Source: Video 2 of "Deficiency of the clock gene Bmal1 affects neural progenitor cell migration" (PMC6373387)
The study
The authors compare mice lacking the core circadian clock gene Bmal1 (Bmal1-/-) with wild-type littermates (Bmal1+/+), in brain tissue and in cultured neural progenitor cells (NPCs), to ask whether a disrupted molecular clock matters for NPC migration.

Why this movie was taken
It is the Bmal1-/- example from the in vitro migration assay; a separate movie shows wild-type cells. NPCs were isolated from the forebrain of newborn (P0 to P3) mice, grown as floating neurospheres (balls of cells) and passaged, then seeded on poly-D-lysine-coated dishes in migration medium without added drug. Imaging is phase-contrast light microscopy at 100x magnification: no fluorescent marker, so grey levels are only optical contrast. Single panel, 25 frames, one every 60 min, covering the first 24 h after seeding. No clock or scale bar is visible in the frames supplied.

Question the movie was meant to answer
What do Bmal1-/- neurospheres and their cells do during the first 24 h after seeding, and do cells move away from the spheres, how far and how fast?

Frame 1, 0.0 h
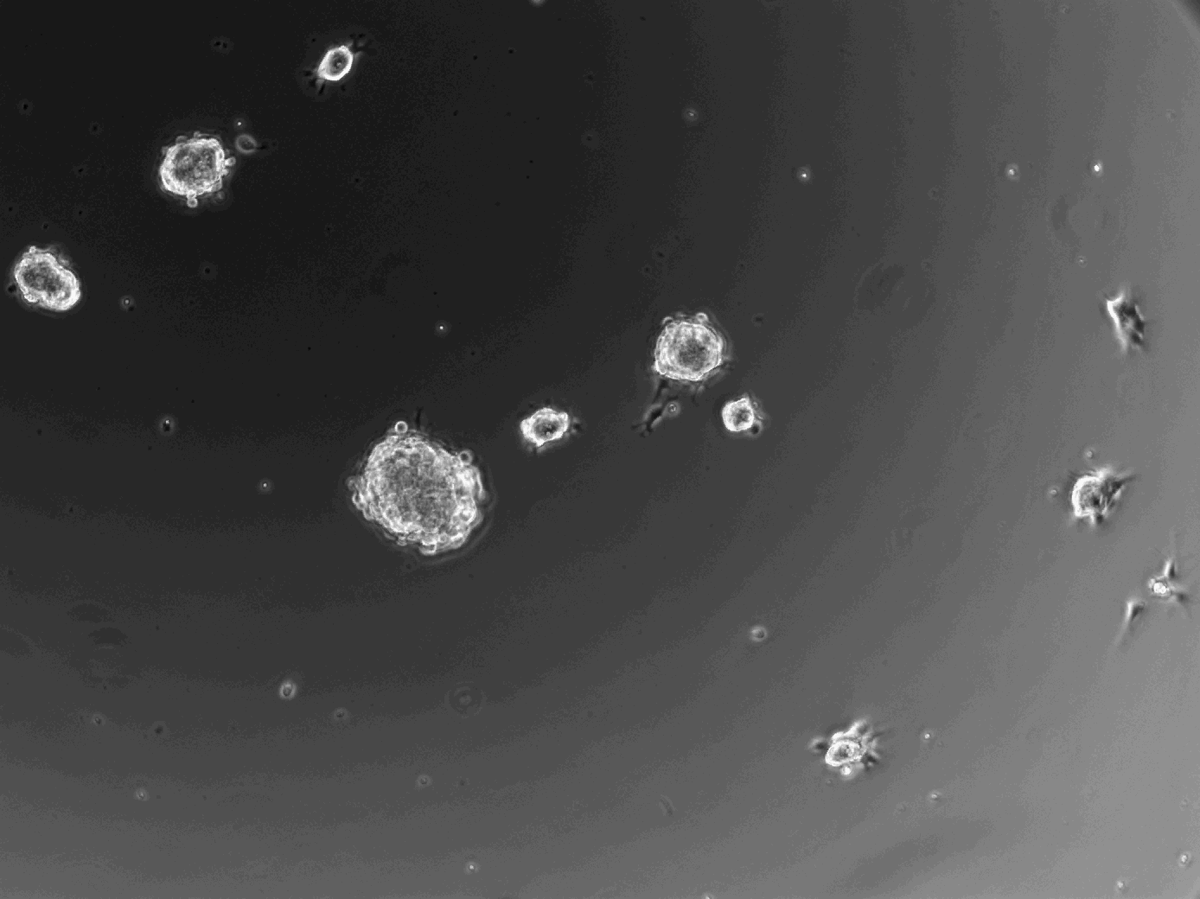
Neurospheres are balls of neural stem and progenitor cells from newborn forebrain, held together by cell-cell adhesion while they float. On poly-D-lysine, a positively charged coating, surface cells can stick, spread and extend processes. Leaving the sphere then requires them to build actin-rich protrusions, gain traction, loosen their contacts with neighbours and pull the cell body forward. BMAL1 normally pairs with CLOCK to drive rhythmic transcription, including of *Per* and *Cry*, so these Bmal1-/- cells lack a working core clock. The movie tests whether they can still disperse; judging any deficit needs the wild-type movie.

The culture is at the start of attachment, and most cells are still packed in their spheres. The largest sphere and its medium-sized neighbours remain compact and phase-bright, as thick, rounded tissue does, with round cells budging out at their rims but no surrounding halo of migrants. Adhesion has nevertheless begun: thin, phase-dark processes reach from several rims, and one or a few flattened cells lie just below a medium sphere, probably having crawled out of it. Several small clusters are already spreading with spiky processes, perhaps because more of their cells touch the substrate. Scattered small round bodies are probably single cells or debris; their viability cannot be judged here.

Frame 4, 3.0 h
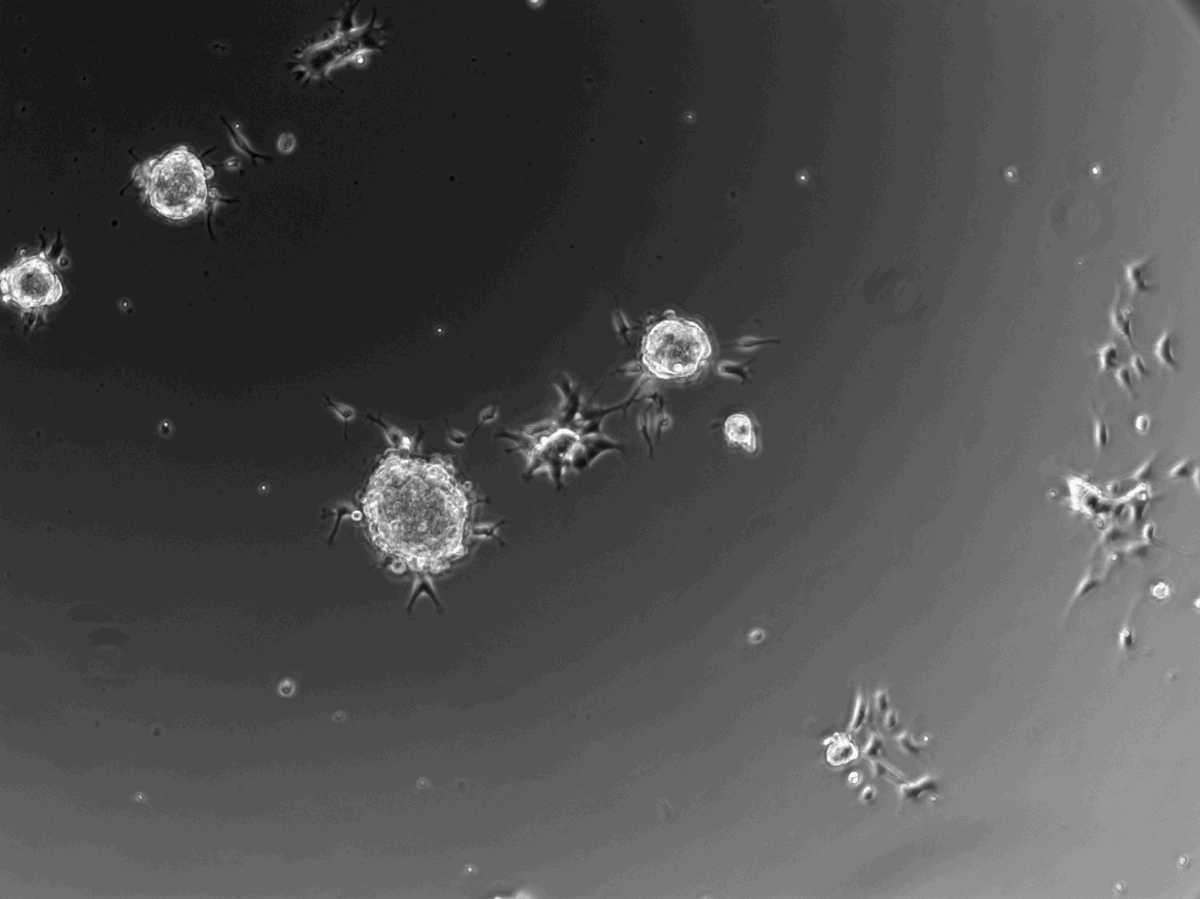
The Bmal1-/- progenitors have moved from attachment to spreading and early dispersal, so losing the core clock does not prevent them from starting to migrate. The small clusters go first: the one beside the largest sphere sends out spikes by 1 h and is a flattened star by 3 h, while those at the far side and below break up into separate, elongated cells. Cell-substrate traction is probably overcoming cell-cell adhesion there.

The larger spheres keep a compact core and release cells only from their rims, mostly after 1 h. One cell leading from the largest sphere is free by 3 h, about half a sphere diameter out, having advanced roughly a third of a diameter in the last hour. Spheres also shift slightly, perhaps tugged by attached cells or still loosely anchored.

One small sphere stays round and nearly process-free, so small size alone does not explain early spreading, as I suggested earlier. A few dispersed cells are rounded, whether from division, weak adhesion or damage.

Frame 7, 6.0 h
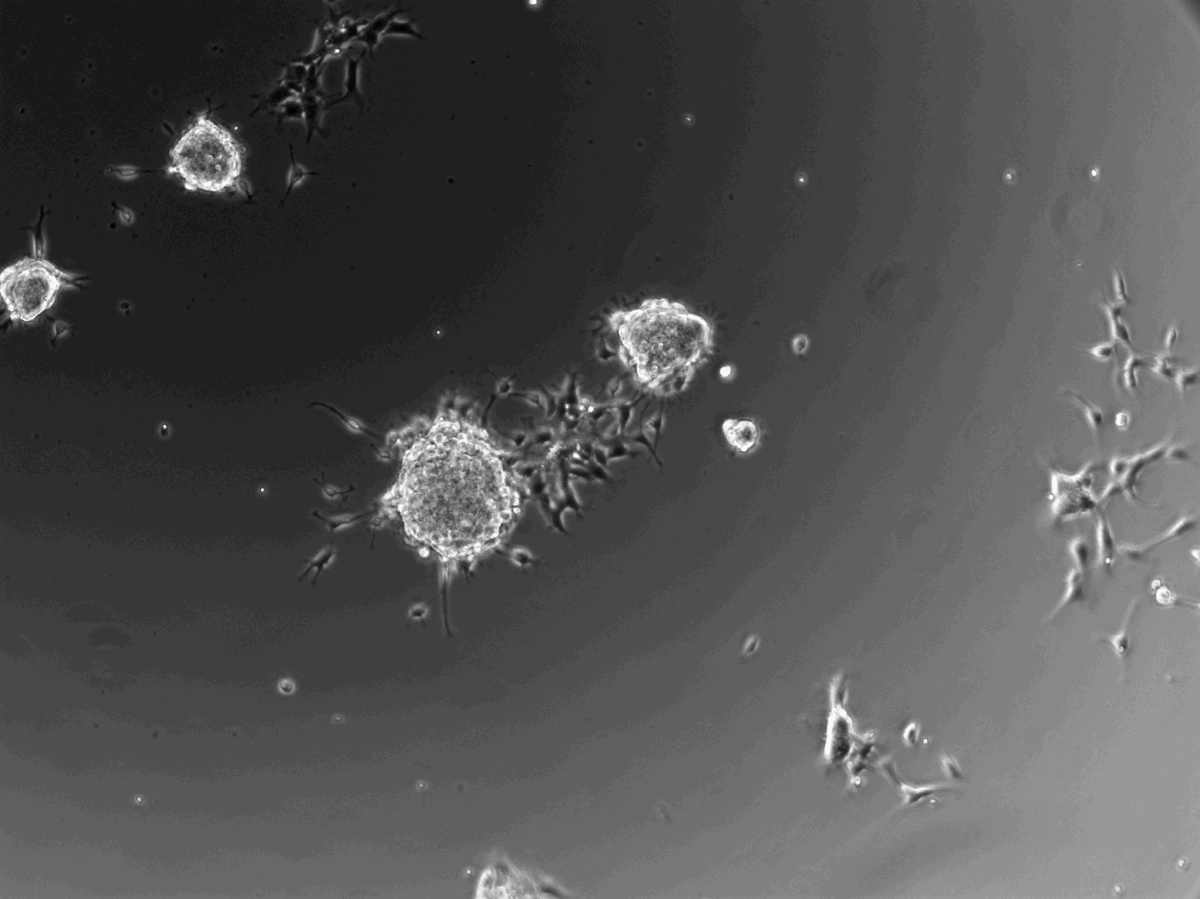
The Bmal1-/- progenitors now release single cells from several spheres, but leaving is reversible and some of these cells stall. By 6 h roughly eight cells lie free around the largest, medium, corner and outermost spheres. One that left the medium sphere by 4 h sits nearly two-thirds of that sphere's diameter off its rim, then rounds up and stops; another rounds up closer to the rim. Weak adhesion, division and damage all remain possible. The largest sphere's leading cell travels farther out by 4 h, but by 5 h what is probably the same cell lies back at the rim, its long process still pointing outward, and by 6 h it edges out again. My earlier "free" therefore did not mean committed to leaving.

The star beside the largest sphere flattens into a loose network whose processes reach cells at the sphere's edge by 4 h, and the two touch by 5 h. The sphere shifts about a third of its diameter toward the network between 4 and 6 h, as this contact forms. Tension through the contacts is a likely cause, although rim cells crawling could also move it.

The medium sphere changes between 5 and 6 h from round to a broader, angular mass, suggesting that its anchored rim is spreading. Other small clusters loosen into chains, while the small round sphere still barely spreads.

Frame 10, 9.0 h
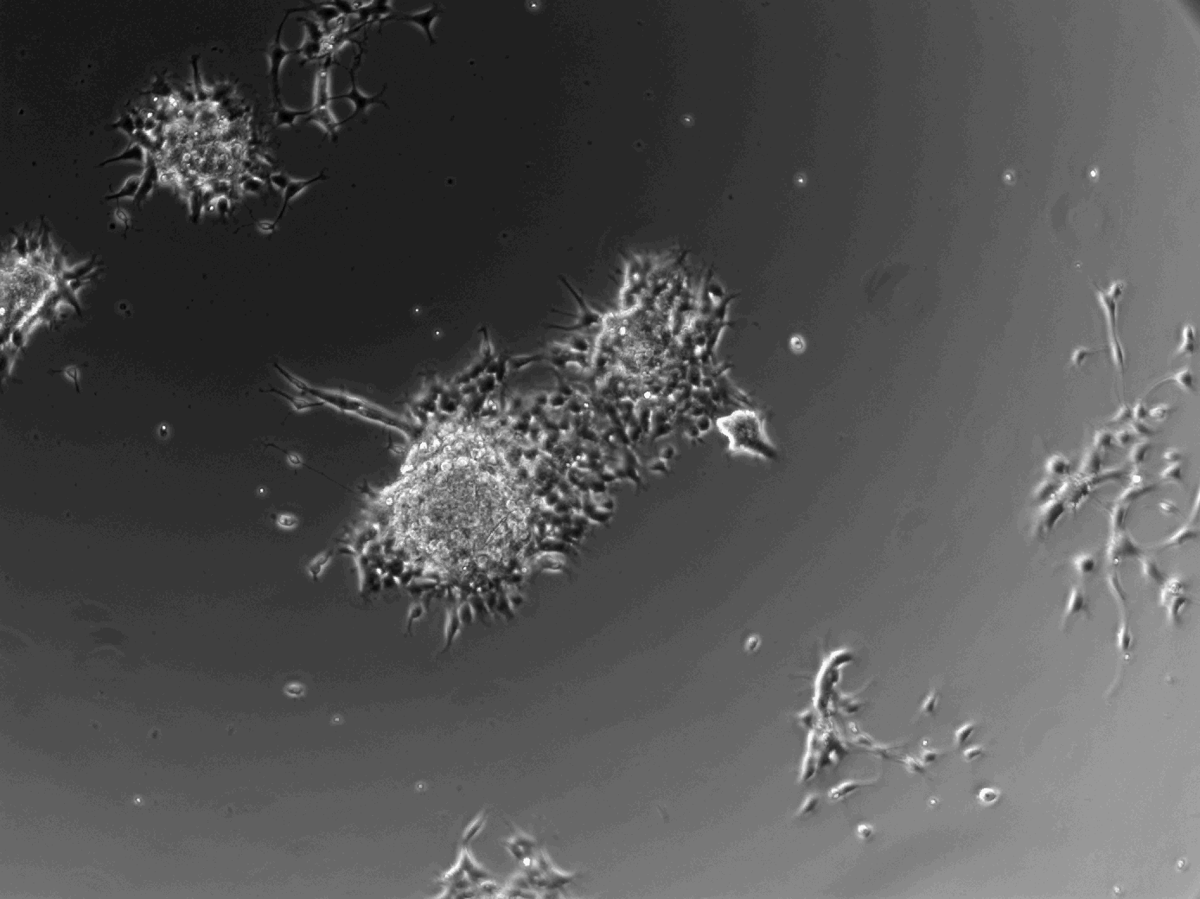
The Bmal1-/- spheres are now flattening onto the substrate, so most dispersal shifts from single rim cells to collective spreading. The medium sphere goes first: a fringe forms at 7 h, and by 8 h its bright, compact dome has become a thin mat of dark, separate cell bodies. The sphere farther out toward the corner follows, its footprint widening about one and a half times by 9 h. That is too fast for proliferation. Substrate adhesion and traction are probably overcoming the cohesion and tension that kept the cells balled.

The largest sphere keeps a thick core, perhaps because more of its cells lie far from the substrate, but rim cells build a skirt around much of it. By 9 h this skirt, the former star network and the medium sphere form one continuous sheet. The earlier leading cell now runs with a bundle of elongated cells or processes that reaches about one core diameter outward.

Not every cell stays in contact. On the largest sphere's free flank one cell rounds up and parts from the rim by 9 h, while its neighbour crawls out nearly a third of a starting diameter per hour, still trailing a thin process. The small round sphere turns angular and spiky and meets the sheet's edge, so its spreading was delayed, not absent.

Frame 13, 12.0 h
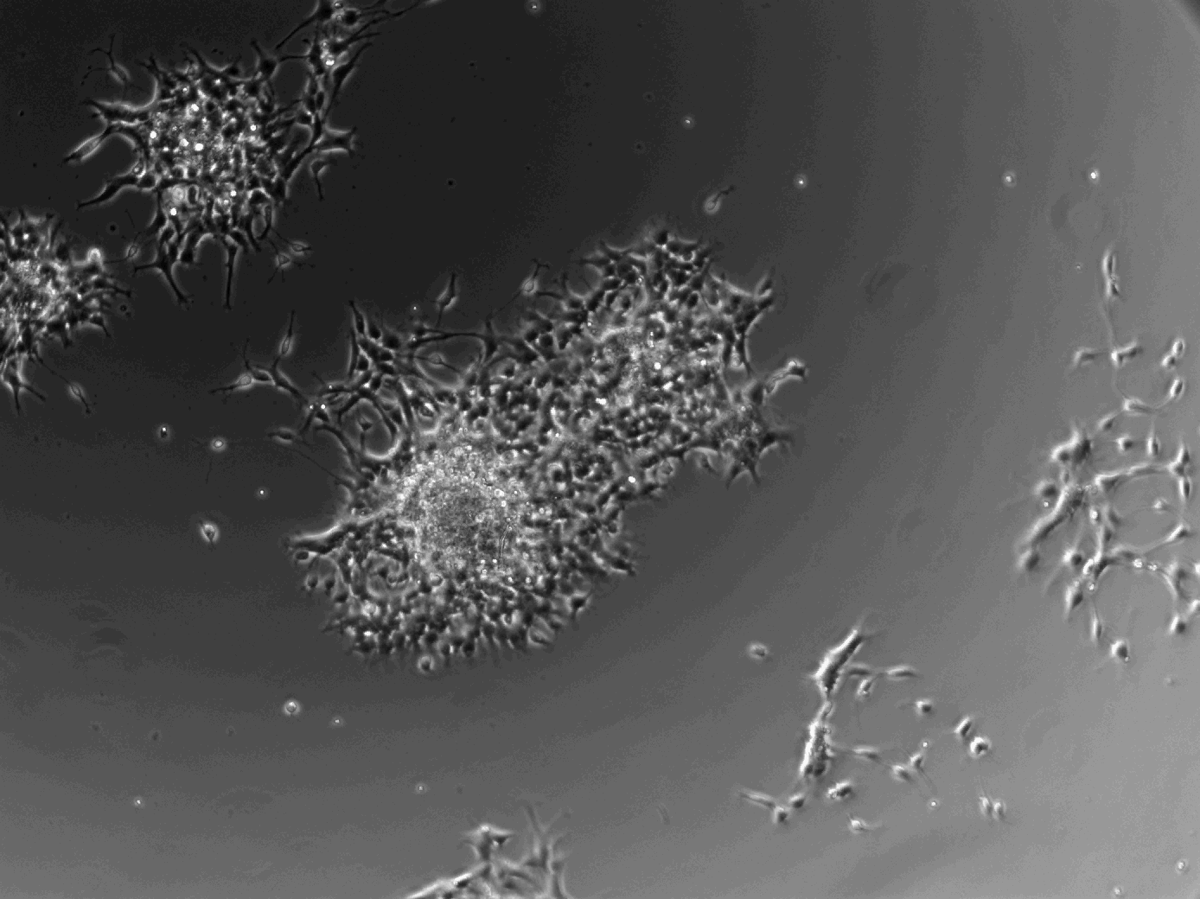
The Bmal1-/- progenitors are still spreading mainly as a connected sheet, while a few cells break away completely. Two single cells on the largest sphere's free flank each move outward by about 0.6 of its starting diameter in 3 h. One is already rounded and detached; the other trails a thin process to the sheet until 10 h, loses it by 11 h, rounds up and stops. Complete escape is therefore possible without BMAL1, though the second cell's halt suggests that it is not always sustained.

The small round sphere, a late spreader, flattens by 10 h and is absorbed into the sheet by 11 h. The medium sphere loses most of its thick center, and the corner sphere thins into separate cell bodies and links up with the neighboring network. The largest sphere keeps its core, but the core's border blurs while its lower skirt advances about a quarter of a core diameter in 3 h, probably because core cells descend and feed the skirt; division may add a little.

The outward bundle contains several cells, which separate by 11 h into a branched chain whose leading cells also gain a little under half a core diameter. Gaps open behind them, and tailed cells project from the upper edge. One tailed cell appears just beyond the medium sphere's edge at 12 h, not there an hour before, so it probably left that edge. Dispersed clusters mostly rearrange into chains and loops.

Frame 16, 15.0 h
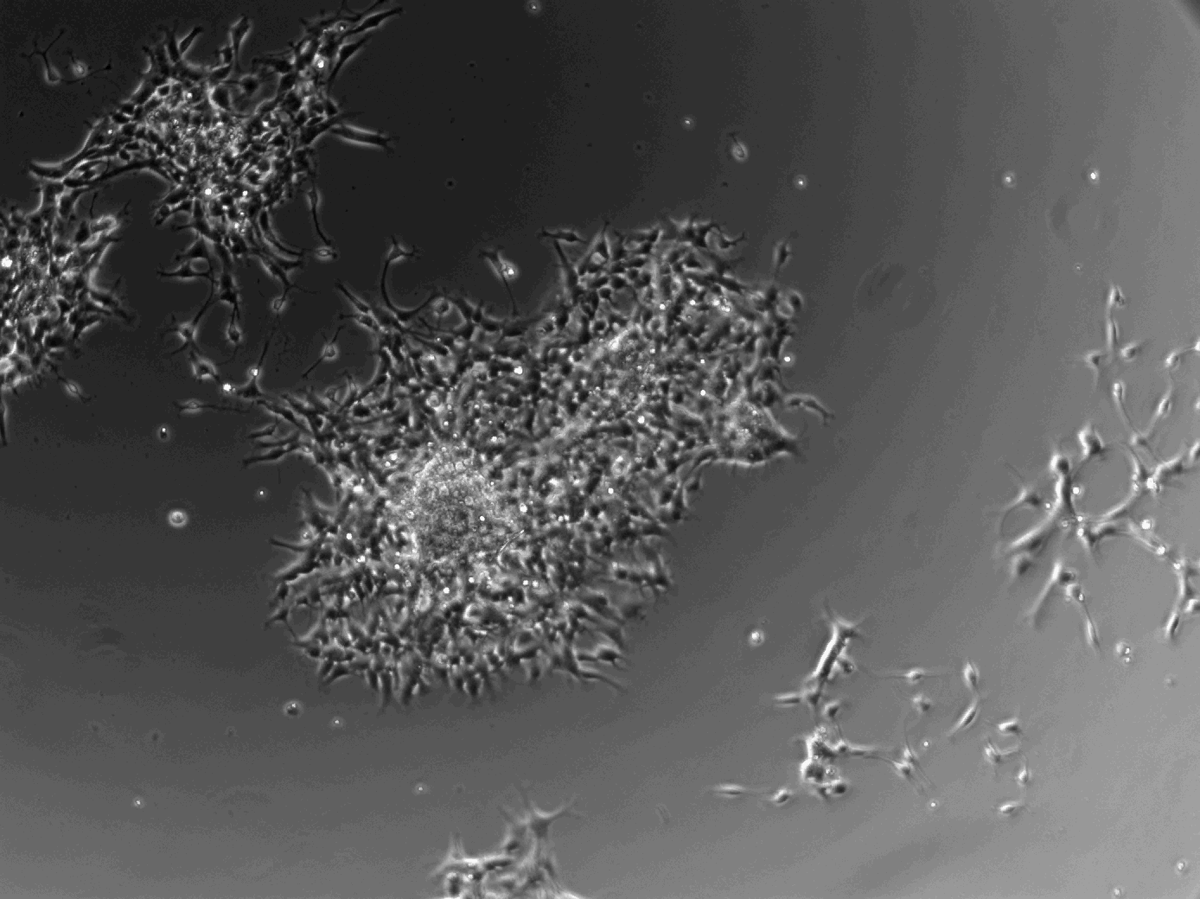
The Bmal1-/- progenitors are still spreading mostly as a cohesive sheet, with edge cells now more clearly polarized outward. The lower skirt gains about a third of a core diameter in 3 h, and by 15 h many of its border cells are elongated with processes pointing outward. The largest sphere's core shrinks modestly, supporting my idea that its cells feed the sheet. Former gaps near the upper edge largely fill in.

Neighboring spheres are joining: a bridge of cells links the corner sphere to the one beside it by 14 h, while chains from the corner sphere approach the main sheet's branched chain. Guidance or chance encounters could explain this.

Complete separation is uncommon, but it lasts for some cells. The tailed cell beyond the upper edge stays detached and moves about half a core diameter farther out. The rounded cell that left the largest sphere's flank is also still alone, having crept on by about a quarter of the sphere's starting diameter and alternated between round and elongated, so it is probably alive. Another cell rounds up yet remains tethered by a thin process, perhaps because rear release is incomplete; division or stress could also round it. Dispersed clusters keep exchanging contacts without clear outward progress.

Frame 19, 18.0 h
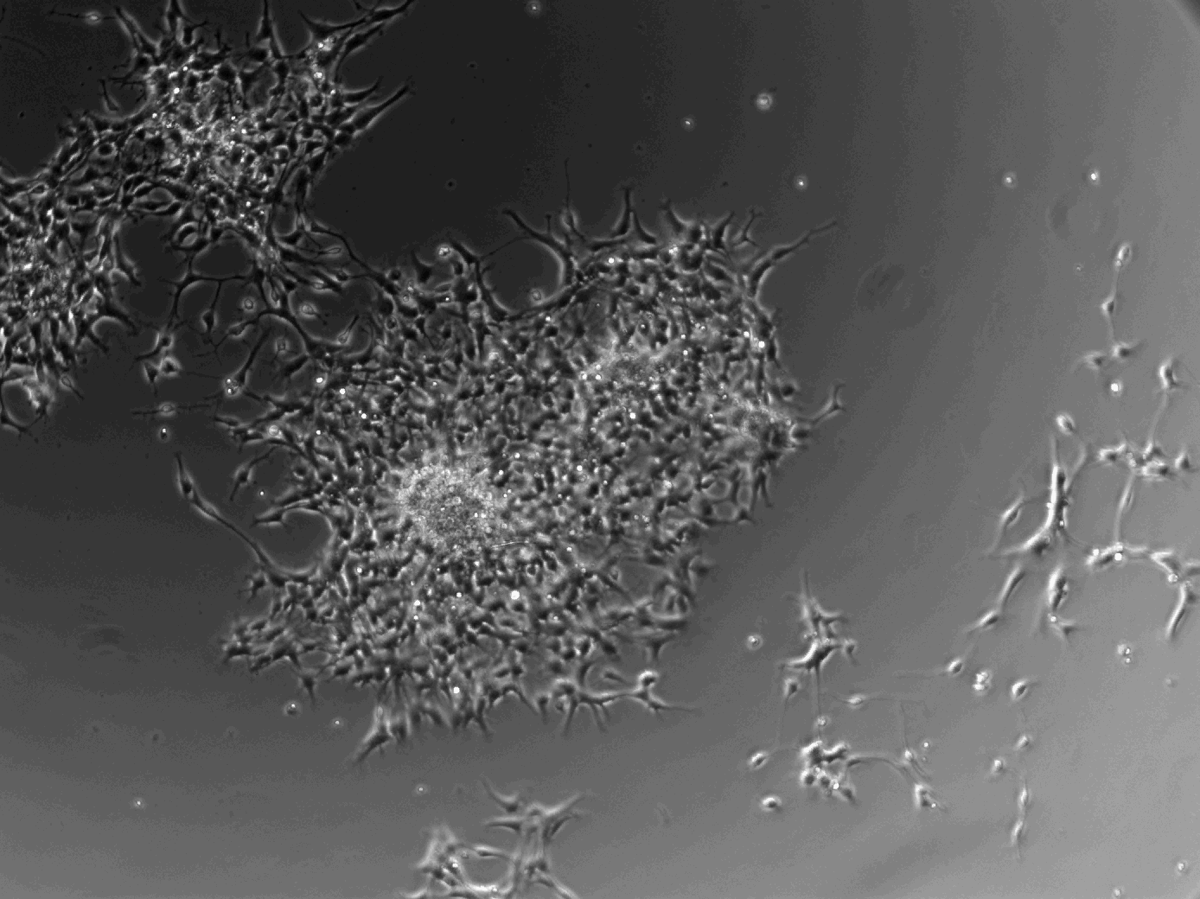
The Bmal1-/- spheres are now fusing into one connected network while the sheet keeps spreading. By 17 h, elongated cells and chains bridge the corner sphere to the main sheet, and its link to the sphere beside it thickens. The lower skirt gains nearly a third of a core diameter in 3 h, with a larger advance at its far side, and the notch opposite partly fills. The core shrinks again and takes on a radial fringe, consistent with its cells still feeding the sheet.

A chain reaches outward beside the lower skirt. The sheet edge at its base forms a smooth concave arc, probably held taut between adhesion points. The chain reaches the lone cell that had been separate from the largest sphere's flank since 9 h: that cell drifts back toward the chain's path, elongates by 17 h and appears to be the one at the chain's tip by 18 h. So rounding need not mean damage, and even hours of separation can end in renewed contact.

The detached cell above the sheet moves outward by a little over half a core diameter and is round by 18 h, so it remains the clearest lone migrant. Among the dispersed clusters, one loop is pulled wider and thins along its sides, and other cells line up into a chain: contacts remain changeable.

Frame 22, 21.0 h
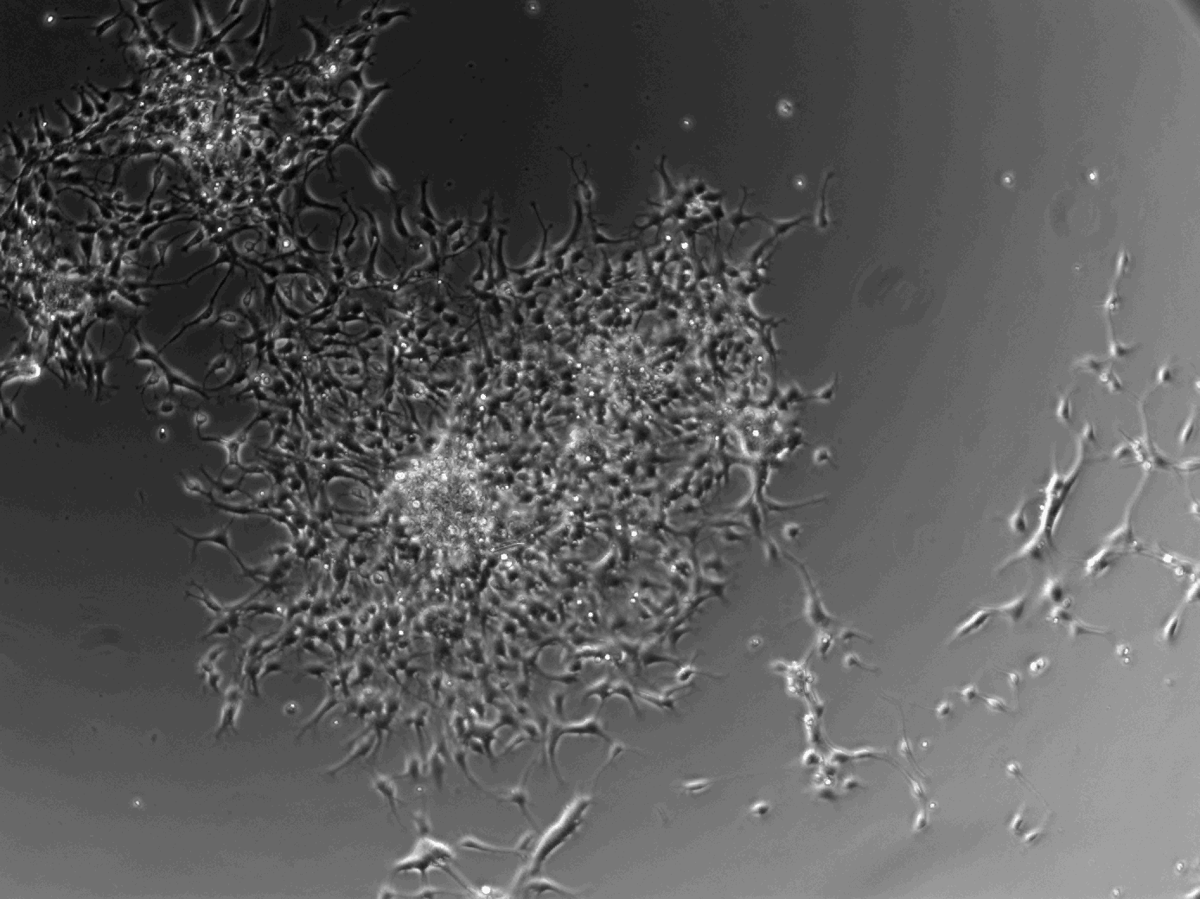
The Bmal1-/- culture is merging across the dish: spreading tissue and formerly separate clusters now bridge the gaps between them. The nearest dispersed cluster stretches into a chain by 20 h, one process pointing at the sheet, and by 21 h elongated cells link it to a new branched protrusion from the sheet's edge. Outgrowth thus came from both sides; a local cue or chance contact could have guided it.

The gap toward the corner sphere fills with cells. The lower skirt advances a little over a quarter of a core diameter, and by 21 h thin processes and outlying cells begin to span the gap to the cluster below. The concave arc is still smooth at 19 h, breaks up by 20 h, and by 21 h its edge has moved outward by about a third of a core diameter with cells and processes crossing the bay, which remains partly open. Any tension that held the arc was therefore temporary.

The core turns more irregular but no longer clearly shrinks, so feeding from it may have slowed, leaving flattening and rearrangement of sheet cells as likely contributors. A few rounded cells now lie just off the edge facing the dispersed clusters, possibly released, but none has travelled far.

